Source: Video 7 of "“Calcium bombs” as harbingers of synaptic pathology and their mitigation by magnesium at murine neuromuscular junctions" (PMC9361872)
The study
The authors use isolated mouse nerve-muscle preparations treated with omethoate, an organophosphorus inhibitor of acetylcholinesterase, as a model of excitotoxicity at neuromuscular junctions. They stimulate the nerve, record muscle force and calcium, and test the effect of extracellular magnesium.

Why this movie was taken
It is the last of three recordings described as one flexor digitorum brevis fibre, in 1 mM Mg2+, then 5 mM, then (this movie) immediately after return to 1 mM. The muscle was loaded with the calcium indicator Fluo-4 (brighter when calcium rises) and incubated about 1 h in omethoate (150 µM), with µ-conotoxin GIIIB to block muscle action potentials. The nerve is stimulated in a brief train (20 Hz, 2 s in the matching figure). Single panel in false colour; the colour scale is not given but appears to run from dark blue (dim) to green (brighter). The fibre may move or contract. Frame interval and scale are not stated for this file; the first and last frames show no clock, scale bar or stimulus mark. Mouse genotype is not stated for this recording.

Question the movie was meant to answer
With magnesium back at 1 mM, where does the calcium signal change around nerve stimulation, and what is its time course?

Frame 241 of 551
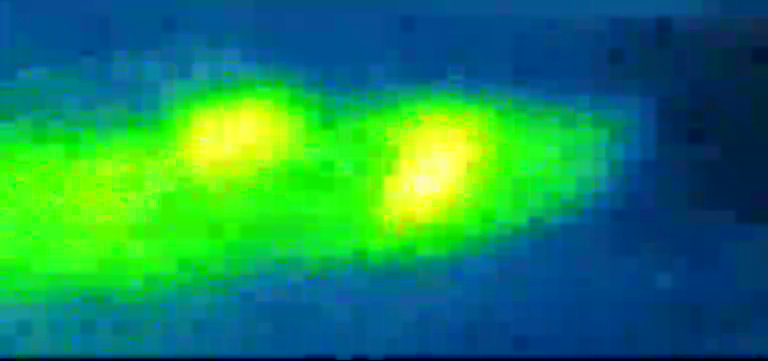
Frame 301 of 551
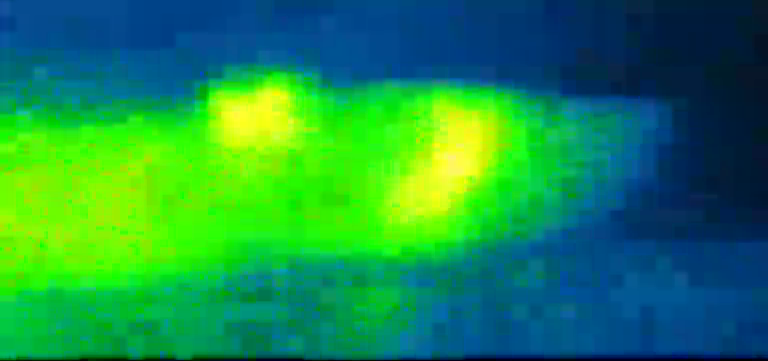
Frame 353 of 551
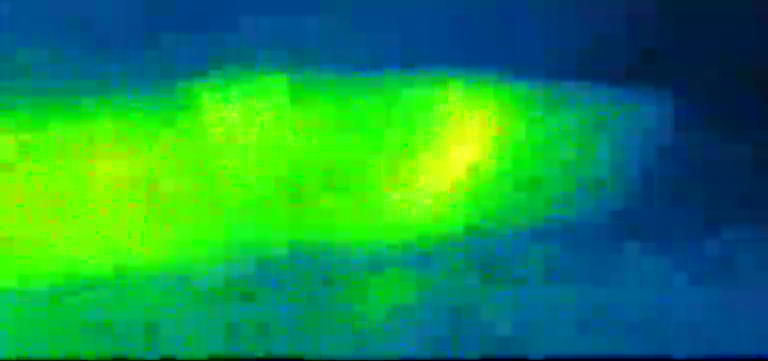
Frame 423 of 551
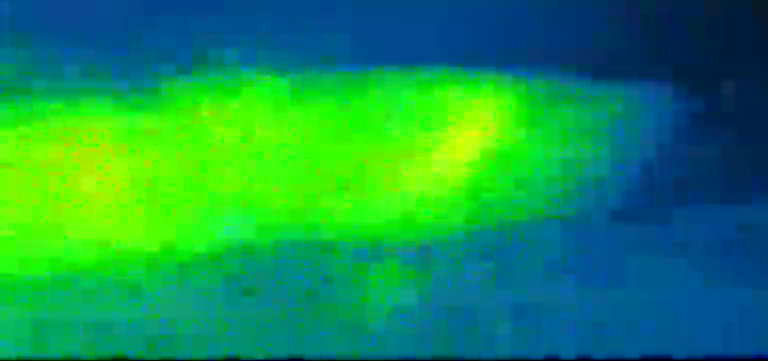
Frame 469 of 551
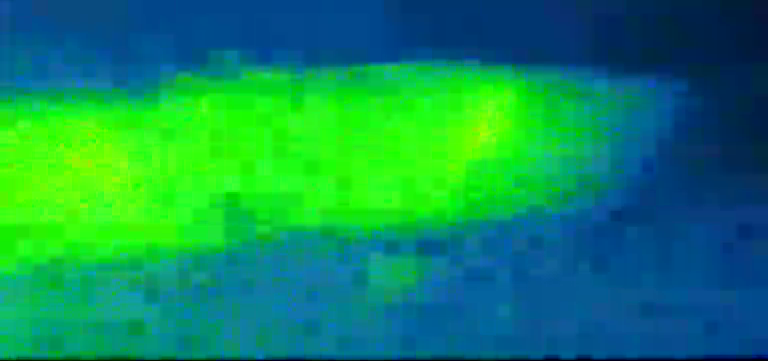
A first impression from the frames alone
When the train stops, the tapering end clears quickly but the wider part stays high, leaving a steep calcium step at the oblique band. Seen: the tapering end is clearly bright while the beat runs (frames 205-236), dims from the end of the beat to about frame 261, and stays dim. The wider part only dips and remains bright to the end. The transition lies just beyond the tip-side band. Known: short fibres of this muscle are reported as effectively isopotential for synaptic responses (PMC9826304). Inference: if lasting endplate depolarisation alone held calcium high, both ends should stay high. The asymmetry suggests a spatially restricted after-source, local store release, or different reuptake. Taper, stretch and focus also reduce light at the tip.

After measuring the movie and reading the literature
Fibre end dims first when stimulation stops
In two of three recordings of one poisoned muscle fibre, the thin end lost roughly a third of its calcium-dye light within about 0.2 s of the end of nerve stimulation while the wide part lost under a tenth, but there was no sharp step, and fibre movement and shape may explain part of the difference.

Calcium, voltage and fibre thickness were not measured separately here, and cannot be from these files. What follows is about light, in three recordings of one described fibre.

The fibre's acetylcholinesterase is poisoned and its muscle action potentials are blocked. Its nerve is driven for two seconds. Two bright spots form, and the fibre tapers to the right. The first reader saw the taper go dark when the train ended while the wide part stayed bright, and suspected a restricted after-source of calcium.

The early dimming is real. Between frames 234 and 255, light summed across the tip falls 36%, against at most 9% between the spots and 4% in the wide left part. Two colour-table guesses and three background levels keep the tip loss at 30-40%. The outline holds at x about 650, and the tip becomes slightly wider, so simple sliding or stretching does not explain it. Onset matches train end in Figure 6I. One single-frame drop looks like compression, so the speed is uncertain.

Other parts fail. There is no steep step: slope scaled to the body was 0.0051 at rest, 0.0107 late in the train, 0.0074 just after and 0.0057 at the end. The tip stays lower in peak brightness, but its summed light returns to within 1-8% of the late-train value by the end, with background and shape change mixed in. Compared with rest, only the outermost taper falls below the body, and edge placement makes that ratio uncertain.

The sister movies split. Video 5 repeats the loss, 26-34% near the end against 5-10% in the body, but the outline narrows as well. Video 6, in 5 mM magnesium, does not: the tip moves outward and the middle loses more. It later ends with the tip below its own rest although no afterglow is seen, so posture or shape can make a lasting dim tip. That is 2 of 3 recordings, one fibre.

My reading is that stimulus-driven calcium stops along the visible fibre, the far end shows this most, and shape and movement exaggerate the contrast. The wide part's glow outlasts the spots in both low-magnesium recordings, so it is not clearly an after-source. A restricted source and a mainly mechanical explanation both remain possible. Electrical uniformity does not settle it.

Figure 6H shows the dim tip, and 6I plots one endplate trace. Figures 4 and 5 show no end-to-end comparison. The paper already reports localisation and warns about movement. Searches found nothing closer. What is new is small.

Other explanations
1. Movement, tilt, focus or shape accounts for nearly all of it, about 25%. For: band moves and tip widens; a neighbour appears near frame 252; Video 5 outline narrows; Video 6, without afterglow, ends with the tip below its own rest (x 640-680 about -43 to -55% against rest -25 to -37%, both relative to late train) while the body is near rest; Video 7 summed tip light recovers. Against: fast summed-light loss at a fixed edge, timed to train end.

2. Spatially restricted after-source on the endplate side, about 15%. For: outer tip ratio to rest falls while body stays 1.44. Against: shallow ramp, no boundary at the band; the left body is away from both foci and stays high after they fade; same residue in Video 5.

3. Faster reuptake at fibre ends, about 3%. Not separable from the best reading here.

4. Compression or display scaling alone, about 2%. For: one-frame step at 244-245. Against: decline begins at frame 234, survives two colour-table guesses and three backgrounds, and repeats in Video 5.

The isopotential argument does not decide: uniform voltage need not mean uniform calcium, and PMC9826304 speaks of synaptic responses.

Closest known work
PMC9361872 (source, opened; nearest). Same: calcium persists near the endplate after the train and falls elsewhere, shown in Fig 4D-I and 6D-I; spread put at about 100-200 µm. Left as new: only a regional measurement of loss at the visible tapering end in one fibre.

PMC9826304 (opened, passages). Same muscle, conotoxin and AChE inhibition; states FDB fibres under 1 mm are isopotential for synaptic responses. Differs: no calcium map along the fibre in the passages read.

PMC6062086 (opened, keyword passages). Models calcium diffusion within a half sarcomere of mouse fibres; the passages read do not treat gradients along a whole fibre.

Six searches returned no report of faster calcium decay at the tapering end after AChE inhibition. Titles and abstracts only, so absence is weak evidence.

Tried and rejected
- Sliding, thinning or stretch as the sole cause of the fast phase in Video 7: rejected, edge fixed and width grows. Not rejected for Video 5, whose outline narrows.
- 'Steep step': rejected; normalised slope halves from 0.0107 to 0.0057.
- Colour-table and background choice: tested, tip loss stays -30 to -40%.
- Video 6 as a clean fixed-pixel control: unusable for the fast phase, because the tip moves outward; its outline printout was cut short.
- Exact repeated frames: none below the difference threshold. Clipping of the wide part: red channel still varies 150 to 96.
- 20 Hz beat by region: 0.02-0.22 index units in frames 180-230, compression-limited, not used.
- First edge detector hit the border at rest (767); replaced by the 50-index isophote at x 742, tested ±15 px.

